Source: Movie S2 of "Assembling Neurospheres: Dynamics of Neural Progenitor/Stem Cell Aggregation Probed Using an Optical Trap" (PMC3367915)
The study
The authors grow neurospheres from progenitors of adult rat hippocampus, dissociate them into single cells or smaller spheres, and use a focused 1064 nm laser (optical tweezers) to hold one cell and bring it near other cells or neurospheres. They study how such cells interact, with or without filopodia, and over what times and distances.

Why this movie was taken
It is one of the examples with two single, untreated cells without visible filopodia, so that any contact is between their surface membranes. The white X marks the trap focus; the trapped cell is brought towards the second cell, which is not trapped and is attached to the coverslip. The trap focus is later moved relative to that cell. Single-panel, unstained transmitted-light view through a 100x oil objective; no fluorescent marker. The printed clock runs from 0.00 to 15.84 s over 100 frames, about 0.16 s apart. Scale bar 10 µm. The X stays at the same place on the screen in the first and last frames.

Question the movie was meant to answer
How do the two cells behave when one is brought to the other, and when the trap is then moved?

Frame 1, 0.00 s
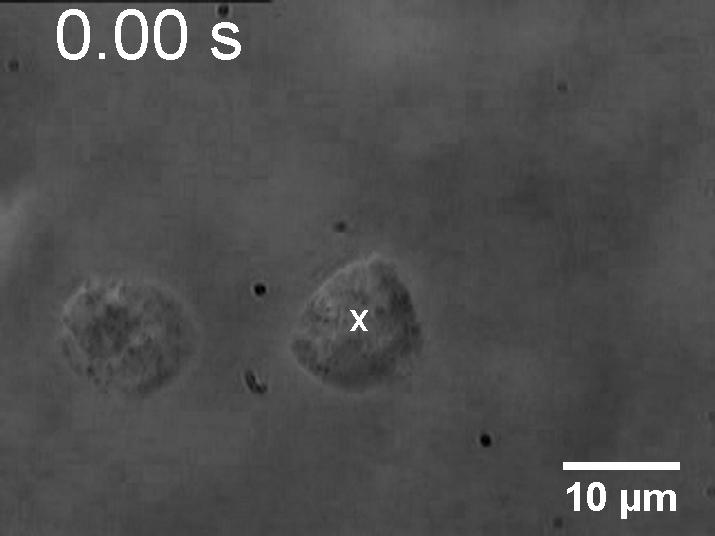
These are two progenitors from adult rat hippocampus, dissociated from a neurosphere and so stripped of their neighbours. In a neurosphere such cells are held together by surface adhesion proteins, notably N-cadherin in other neural progenitor work, which bind across touching membranes and couple to the cortical actin that gives each cell its shape and stiffness. Before they can bind, two membranes must come within tens of nanometres, past the sugar-rich coats that keep them apart. The first bonds can form within seconds, whereas actin-backed strengthening generally takes longer. The trap holds a cell because its contents refract light more than the medium does, and its pull is weak, typically piconewtons to perhaps a hundred. Moving the focus after contact therefore asks whether the new bonds outlast that pull.

At present the cells are separate, with roughly 8 µm of medium between them, so no membrane contact is visible. The trapped progenitor, with the focus near its middle, is about 11 µm across and bluntly angular, with a peaked upper margin; its cortex is probably not evenly relaxed after dissociation. The attached cell is similar in size, rounder and granular, not visibly spread on the glass. Neither shows filopodia, although very fine ones could escape this contrast.

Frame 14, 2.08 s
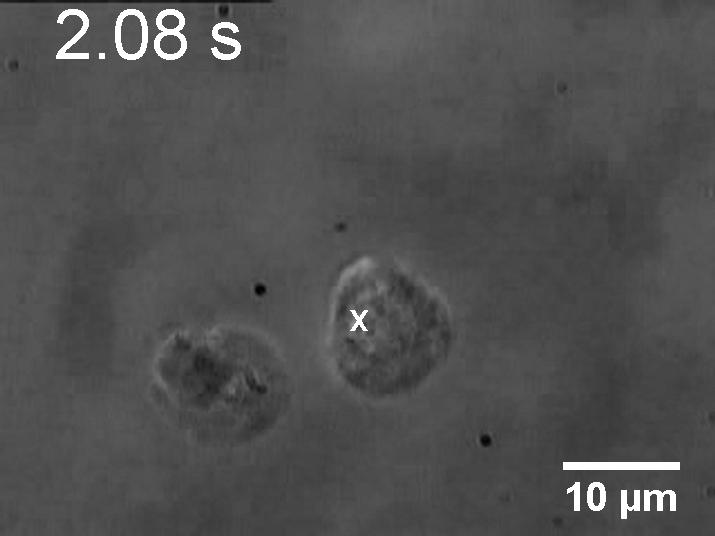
The operator is bringing the progenitors together, and neither cell has crawled. The attached cell has travelled about 9 µm in 2 s, at several µm/s and faster late in the interval, whereas migrating neural progenitors typically cover tens of µm per hour. The fixed focus therefore implies that the stage is carrying this cell toward its neighbour, with its surface bonds to the coverslip holding throughout.

The trapped progenitor has slid roughly 2 to 3 µm the same way, leaving the focus near the margin that faces its neighbour. Medium moving with the stage probably drags it downstream until the trap's pull balances the drag. It has also gone from angular to rounder; because its cortex holds the cell together, this is more likely turning or tilting than remodelling.

About 3 to 4 µm of medium still separates the membranes, so adhesion proteins cannot yet bind across it. The curved dark mark now over the attached cell is stationary dirt, not an organelle.

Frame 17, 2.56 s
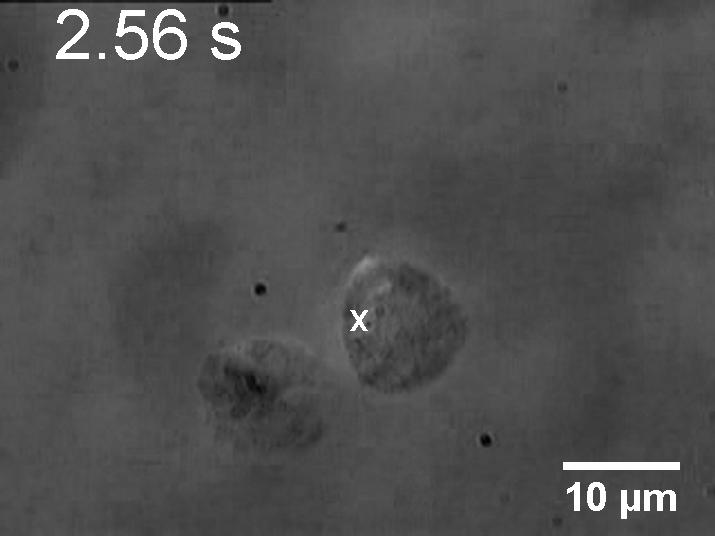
The attached progenitor is still being carried toward its neighbour by the stage, and faster now. It covers roughly 3.5 µm in 0.48 s, speeding up from about 4 to 10 µm/s, while its anchorage to the coverslip holds.

The trapped progenitor yields by only about 1 µm in the same direction, leaving the focus about 1.5 µm inside its near margin. Its larger offset as the stage speeds up fits drag against a spring-like trap: for a cell this size at 10 µm/s, drag should be about 1 pN, or several near the glass. Medium squeezed out from between the cells may add a small push. Because the two cells move unequally and the gap still narrows, to about 2 µm, they are not yet visibly linked.

That distance remains far beyond the reach of cadherins. The attached cell's facing edge has become indistinct, but both cells lost contrast, so blur from motion or focus is likelier than a new protrusion.

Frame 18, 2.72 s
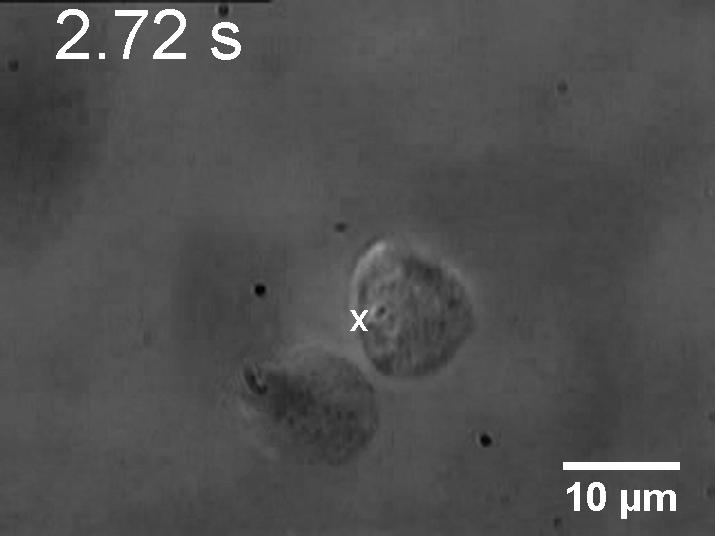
The two progenitors now meet, or come within the limit of what this view resolves, and the trapped cell gives way. The stage is moving at its fastest yet: out-of-focus objects elsewhere in the chamber shift about 6 µm in 0.16 s, nearly 40 µm/s, whereas the attached cell advances only 4 to 5 µm. It had kept pace until now, so its hold on the coverslip is perhaps starting to yield as its neighbour blocks its path, although motion blur limits that comparison. Its facing edge is sharp again, with no protrusion, which supports the earlier blur reading.

The trapped progenitor moves about 2 µm, mostly sideways to the stage motion and away from its neighbour. Drag along the stage direction, perhaps 4 pN at this speed, would not by itself send it that way; a push from the arriving membrane, or from medium squeezed out between them, probably does. The focus now lies at its margin, where the trap's grip is probably weakening. Its blunt corner has returned, consistent with rolling.

Touching edges do not show bonding: membranes tens of nanometres apart would look the same, and cadherins have had almost no time to bind.

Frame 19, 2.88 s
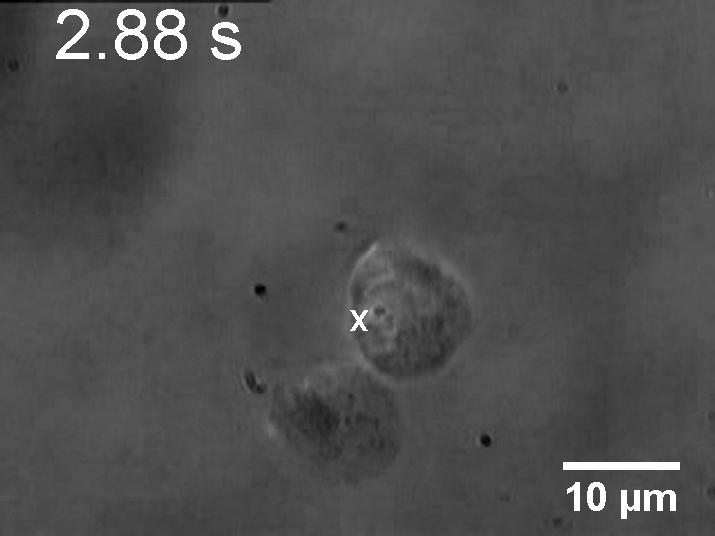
The attached progenitor is now left behind by the stage, so it is no longer firmly fixed to the coverslip. Objects elsewhere in the chamber travel about 7 µm in 0.16 s, over 40 µm/s, while this cell moves only about 2 µm. Its neighbour is in the way: the attached cell lies on the upstream side and is being turned along the trapped cell's lower flank, with the centres still roughly one cell diameter apart. Either its surface bonds have given way, or they were always light.

The trapped progenitor holds its place, perhaps easing back 0.3 µm toward the focus, although the focus is still near its margin. The medium probably drags on both cells, by about 4 pN each at this speed, and the trap seems to resist for the pair. Because that drag pushes the attached cell largely against its neighbour, compression is enough to stop it, and no adhesive bond is needed.

The contact meanwhile shifts along both surfaces, so any first cadherin bonds do not yet lock the cells. Neither outline flattens or stretches visibly at the junction, so I see no sign of cortical deformation or adhesive spreading.

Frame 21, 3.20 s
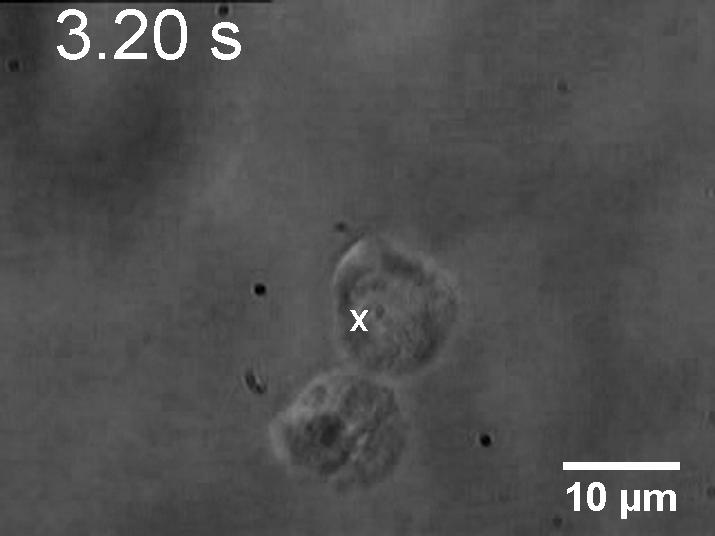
The trap is now winning back its progenitor, because the stage has come to rest and the drag has fallen away. Objects elsewhere in the chamber travel about 2 µm in the first 0.16 s and then stop, while the trapped cell returns about 1.3 µm, at roughly 4 µm/s, so the focus lies well inside its margin again. This bears out the earlier reading of an elastic offset. Moving a cell this size at that pace takes only about 0.4 pN, or a few piconewtons near the glass.

The attached cell moves another 1 to 2 µm and swings farther round to its neighbour's side. The line joining the centres turns about 15°, more than the trapped cell itself turns, so the contact has shifted by roughly 1 µm over that cell's surface. The cells still abut at about one cell diameter. Any bonds present are too few, or too short-lived, to fix the contact in place, though they could still resist separation.

The attached progenitor's granules and dark inner body, perhaps its nucleus, are suddenly clear; less motion blur or a focus change explains this better than reorganisation within 0.3 s. I see no flattening at the junction.

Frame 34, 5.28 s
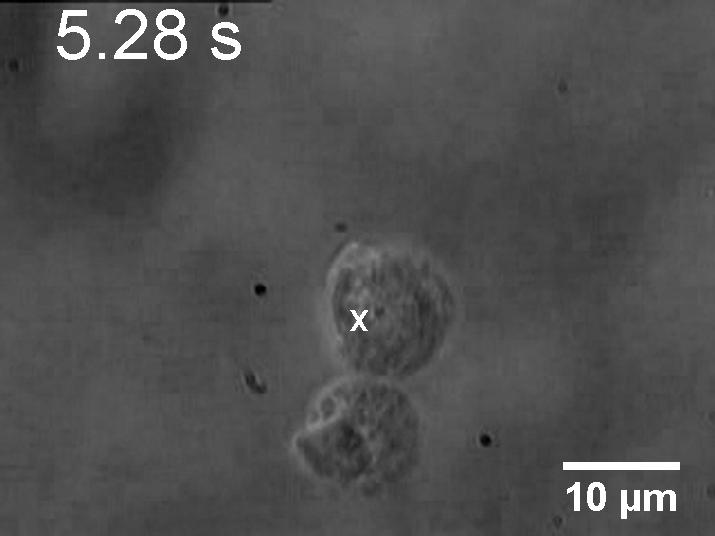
The progenitors have settled into sustained apposition, over 2 s so far, long enough for first cadherin bonds but probably not for actin-backed strengthening. The attached cell drifts another 1.5 µm, mostly in the first second, although objects elsewhere in the chamber stay almost still. The stage is therefore not carrying it, which supports the view that it is no longer firmly anchored.

The trapped cell eases about 0.7 µm nearer the focus while the line joining the centres turns about 10°. Both cells turn by a similar angle in the same sense, so the pair is pivoting nearly as one body instead of sliding. Bonds at the junction would couple them in this way, but friction could too.

The trapped cell then stalls with its middle still 2 to 3 µm from the focus. With almost no drag left, the trap may be gripping a dense, off-centre part of it, or finding its balance for two joined cells. The junction is not visibly broadening.

Both cells look rounder and more granular, more likely through refocusing or tilt than remodelling. The attached cell's dark body now reaches its pointed margin behind a sharp oblique edge, so a lobe or fold fits better than my earlier suggestion of a nucleus.

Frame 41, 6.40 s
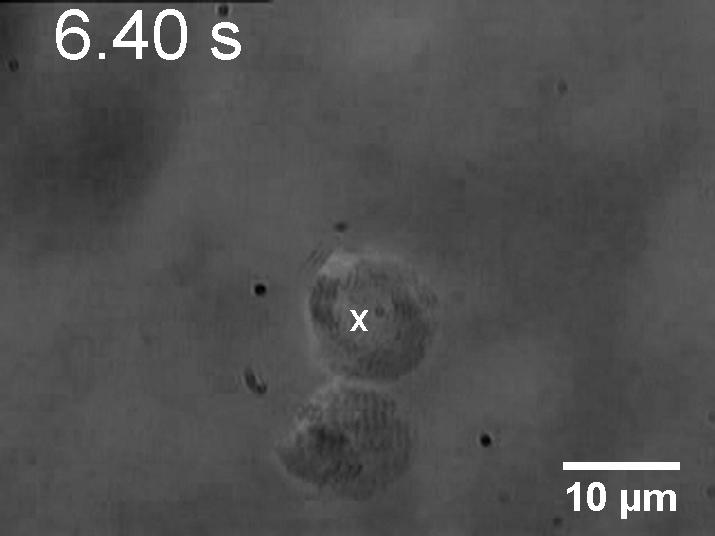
The progenitors rest in apposition for about another second, then the stage reverses and the pair begins to part from the coverslip's motion together. Until 6.24 s the junction neither broadens nor flattens, so adhesive spreading is not visible. The trapped cell also stays 2 to 3 µm off the focus, so its stall was not a slow continuing return.

In the last 0.16 s objects elsewhere in the chamber travel about 2.2 µm, near 14 µm/s, whereas both progenitors shift only about 1.2 to 1.3 µm, by the same amount and in nearly the same direction. The attached cell is thus not riding with the glass: it lags along with the trapped one, as a cell coupled to its neighbour would. The contact has lasted about 3.5 s, long enough for a few cadherin-type bonds.

This does not yet prove adhesion. The trap is still drawing its cell back toward the focus, the medium drags both cells the same way, and a loosely held cell could lag for a moment. What matters next is whether the attached cell stays with its neighbour or leaves with the stage. The lost granules and lobe edge reflect motion blur.

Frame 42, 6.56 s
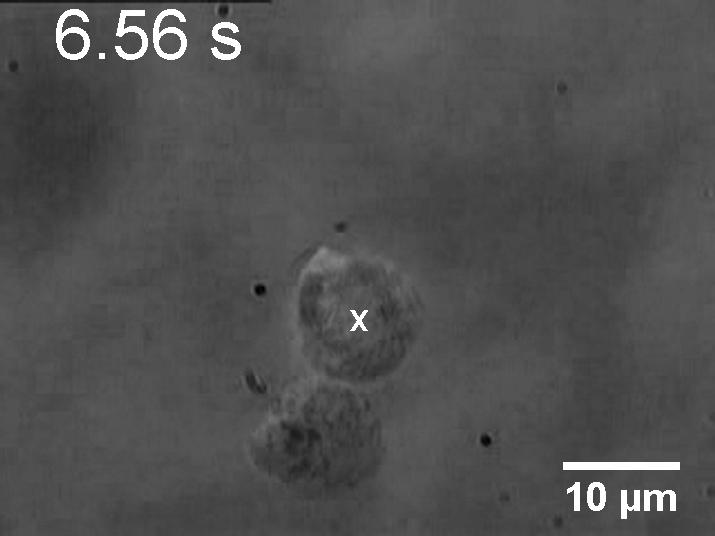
The attached progenitor is falling behind the stage and staying with its trapped neighbour. Objects elsewhere in the chamber travel about 3.9 µm in 0.16 s, near 24 µm/s, but this cell moves only about 2.4 µm. The trapped cell moves about 1.5 µm the same way, which carries its middle just past the focus, so the trap has begun to oppose further travel.

The centres stay about 11 µm apart and the margins still abut. The attached cell moves a little faster than its neighbour and starts to swing round it, because the medium drags it downstream while the junction keeps it close. Turning of the attached cell with this swing would let it keep the same face toward the trapped cell, but blur hides most of its texture. Any bonds therefore permit some pivoting or slip.

I see no stretched membrane or tether at the junction. With drag of only about 2 pN per cell, or more near the glass, a small number of bonds could hold without visible deformation. A lightly stuck cell slowed by the coverslip is not an alternative, since the coverslip is moving faster than the cell.

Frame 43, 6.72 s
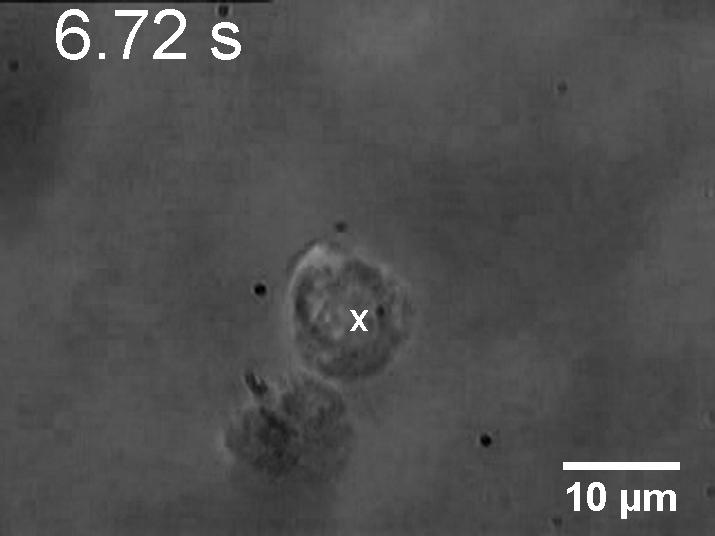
The stage is now leaving the attached progenitor behind, and the trapped cell keeps almost its place. Objects elsewhere in the chamber travel about 4.5 to 5.5 µm in 0.16 s, near 30 µm/s, while the attached cell moves only about 2.7 µm, and much of that is a swing around its neighbour. The trapped cell shifts about 0.5 µm and sits about 1.7 µm beyond the focus, where the trap opposes the drag.

This begins the real test of the contact. The medium is pulling the attached cell downstream by perhaps 3 pN, or more near the glass, and the coverslip no longer holds it back. Its spacing from the trapped cell is nevertheless unchanged at about 11 µm. Some of that drag is still spent turning it around the junction, so not all of it pulls the membranes apart yet.

The line joining the centres swings about 11°, and the attached cell turns about as much, while the trapped cell hardly turns. The attached cell therefore keeps the same face at the junction while the contact moves over its neighbour. Its nearer lobe lies against the trapped cell's lower flank, and neither membrane is visibly drawn out.

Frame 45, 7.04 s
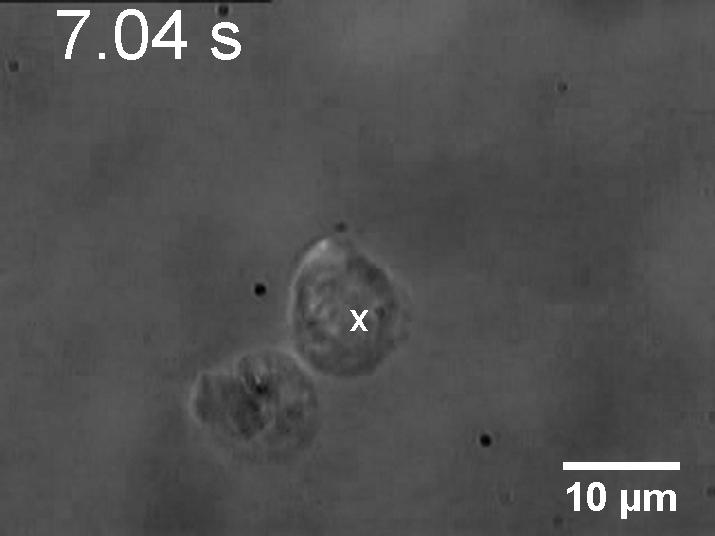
The attached progenitor is swinging downstream around its trapped neighbour while the stage runs on without it. Objects elsewhere in the chamber travel about 8 µm in 0.32 s, near 25 µm/s, but this cell moves only about 3.8 µm and stays 11 to 11.7 µm from the trapped cell's centre. A cell held only at its junction would be carried round in this way by the passing medium.

The line joining the centres swings by roughly 20°, and the attached cell's granules turn by about the same angle. The trapped cell's texture and bright cap turn only about 6 to 10°. The attached cell thus keeps one face at the contact, while that contact shifts by 1 µm or more over the trapped cell's surface. Bonds that break and re-form as fresh membrane arrives would permit this; so would membrane that is dragged along while the bonds hold.

The trapped cell barely moves, leaving its middle about 1.6 µm from the focus, so the trap is resisting drag on both cells. I see no tether, and its more peaked outline probably reflects slight tilting.

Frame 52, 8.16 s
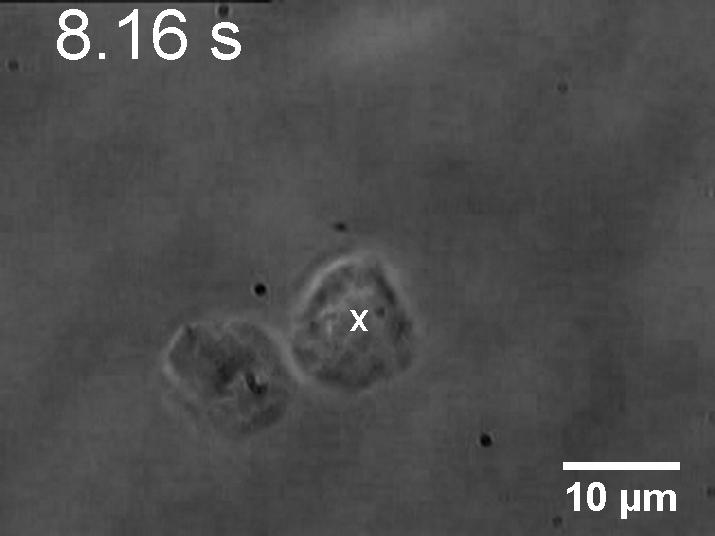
The two progenitors are now being held against the moving medium as a pair. Objects elsewhere in the chamber travel about 24 µm in 1.12 s, near 21 µm/s, whereas the attached cell moves only about 3.2 µm and does not part from its neighbour. Only the trapped cell is held by light, so the contact between the cells must be keeping the attached one from being swept away.

The trapped cell moves about 1.4 µm back, so its middle ends within about 0.5 µm of the focus, as expected when the stage slows somewhat. The centres stay about 11.7 µm apart while the line joining them swings by another 20°, bringing the attached cell farther downstream.

The trapped cell's peak and the attached cell's lobe both turn about 20° in that same sense. The pair is therefore rotating almost as one unit, whereas earlier in the pull the contact moved over the trapped cell. The junction has probably become better fixed, although smaller force along the surface could also stop the slip. I see neither a broader junction nor a tether; a few piconewtons would need only a few bonds.

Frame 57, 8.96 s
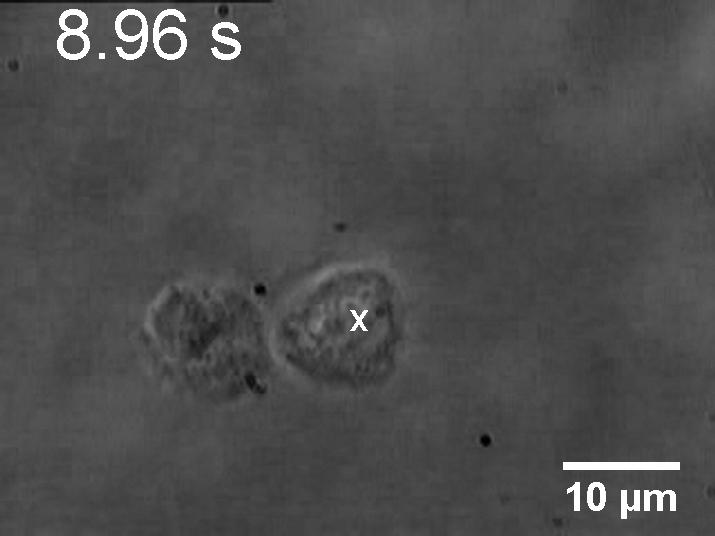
The attached progenitor now trails almost directly downstream of the trapped one, so the junction is carrying tension. Objects elsewhere in the chamber are again moving at roughly 25 µm/s, while the attached cell shifts only about 3.6 µm in 0.8 s and completes its swing: the line joining the centres turns another 18° and lies nearly along the flow. In this position the medium pulls the cells apart, and blocking or compression cannot hold them together.

Between 8.48 and 8.64 s both cells shift about 1.2 µm downstream, leaving the trapped cell's middle about 1.2 µm off the focus. That fits the trap yielding to drag on two linked cells. Drag on the attached cell alone should be 2 to 3 pN, or more near the glass. Single rupture events in fibroblast pairs after 2 s contacts, abolished by removing calcium, had medians of about 36 to 52 pN [PMC8190030], so very few cadherin-type bonds would suffice.

Adhesion now explains the movement best, although the image does not identify the molecule, and a filament too fine to resolve could contribute. The trapped cell tapers toward the junction, through turning or slight cortical stretch; no tether is visible.

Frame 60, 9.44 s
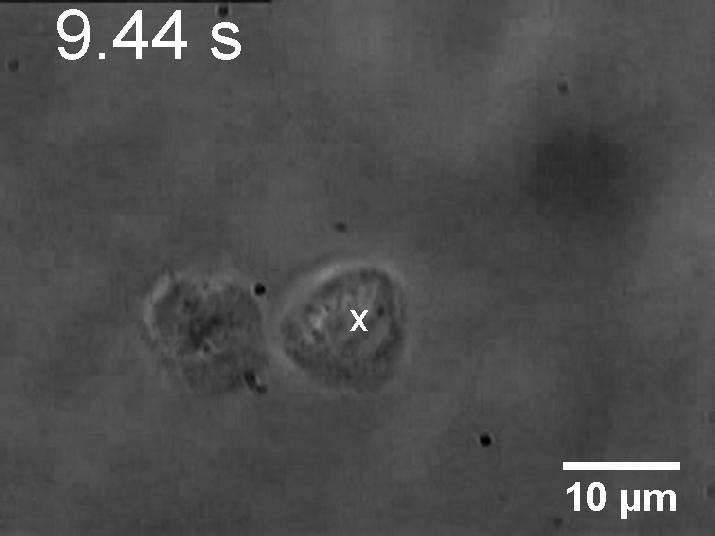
The junction is holding the two progenitors together under its clearest load so far. Objects elsewhere in the chamber pass at about 30 µm/s, covering roughly 15 µm in 0.48 s, while the attached cell shifts only about 0.8 µm. It lies almost exactly downstream of the trapped cell, so the medium's drag, about 3 pN or several near the glass, acts straight across the contact. The centres stay about 12 µm apart, slightly more than earlier in the pull.

The trapped cell also barely moves, its middle about 1 µm off the focus on the downstream side. The trap is therefore probably balancing the drag on both cells, and the contact is passing the attached cell's share across.

The trapped cell's tapered side, which faces the junction, is slightly blunter, so any cortical stretch is small. The pale band between the cells is slightly broader, but edge diffraction there hides whether the membranes still touch closely; short membrane bridges could lie within it. I see no tether. The large defocused shadow now crossing the medium, probably another cell or clump, shows the speed at which a cell not held by the pair travels.

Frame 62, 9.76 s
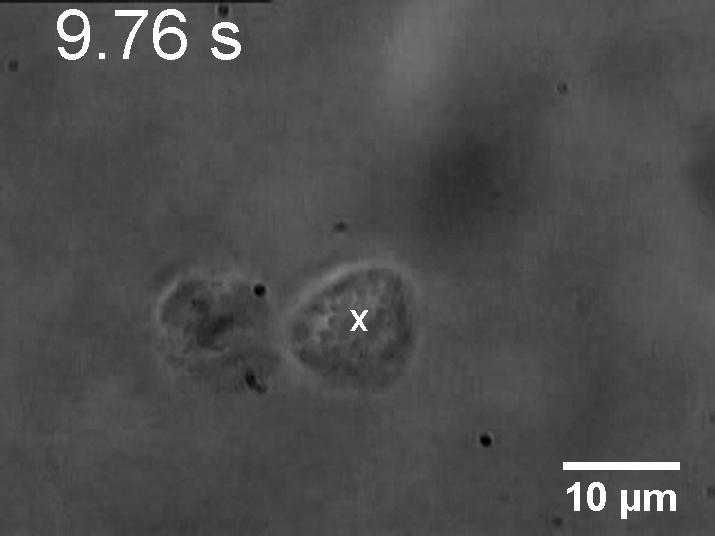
The trapped progenitor now returns almost onto the focus and tows its neighbour upstream, the strongest sign of adhesion so far. Both cells shift about 0.7 to 0.9 µm in the same direction, while objects elsewhere in the chamber still travel about 8 to 9 µm the opposite way over the same 0.32 s. Neither the stage nor the medium can have moved the attached cell this way.

The trap recentres its cell as the drag falls, probably because the stage is braking at the end of this interval, and the attached cell follows at an unchanged spacing of about 12 µm. It lies on the far side of the junction from the direction of travel, so it is being pulled, and a lubricated or merely touching contact would let it drop away.

Since 6.24 s the focus has been moved about 80 µm relative to the chamber, and the pair has not separated. This contact formed in about 3.5 s, which suits a modest number of cadherin-type bonds, though nothing here reports which molecules bind. The membranes show no broad flattened zone, so a strong adhesion need not look extensive at this force.

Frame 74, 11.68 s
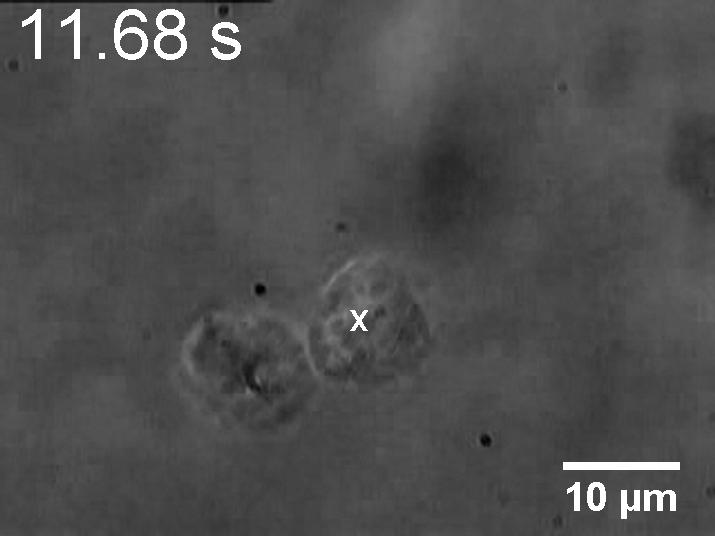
The pair is recoiling in the trap now that the stage has stopped, and the attached progenitor comes along. Objects elsewhere in the chamber stay still to within about 0.2 µm until 10.4 s, yet the trapped cell moves about 1.4 µm and the attached cell about 1.8 to 2 µm the same way. The trapped cell leads and its neighbour follows, so the junction pulls; there is no stage motion to push with. This fits release of the drag that had loaded both trap and contact.

The trapped cell comes to rest with its middle about 1 µm beyond the focus, on the side away from its neighbour. The trap may be finding a balance point for two joined cells, or gripping a dense part of one.

The attached cell then drifts about 2.4 µm around its neighbour while the chamber objects shift by 1 to 1.5 µm at most, in another direction. The trapped cell turns by about the same angle as the line joining them, some 12 to 15°, so the contact stays on the same part of its surface.

The trapped cell's tapered side has rounded, which would suit a stretched cortex relaxing after the load, but focus changed too. Adhesive spreading remains unproven.

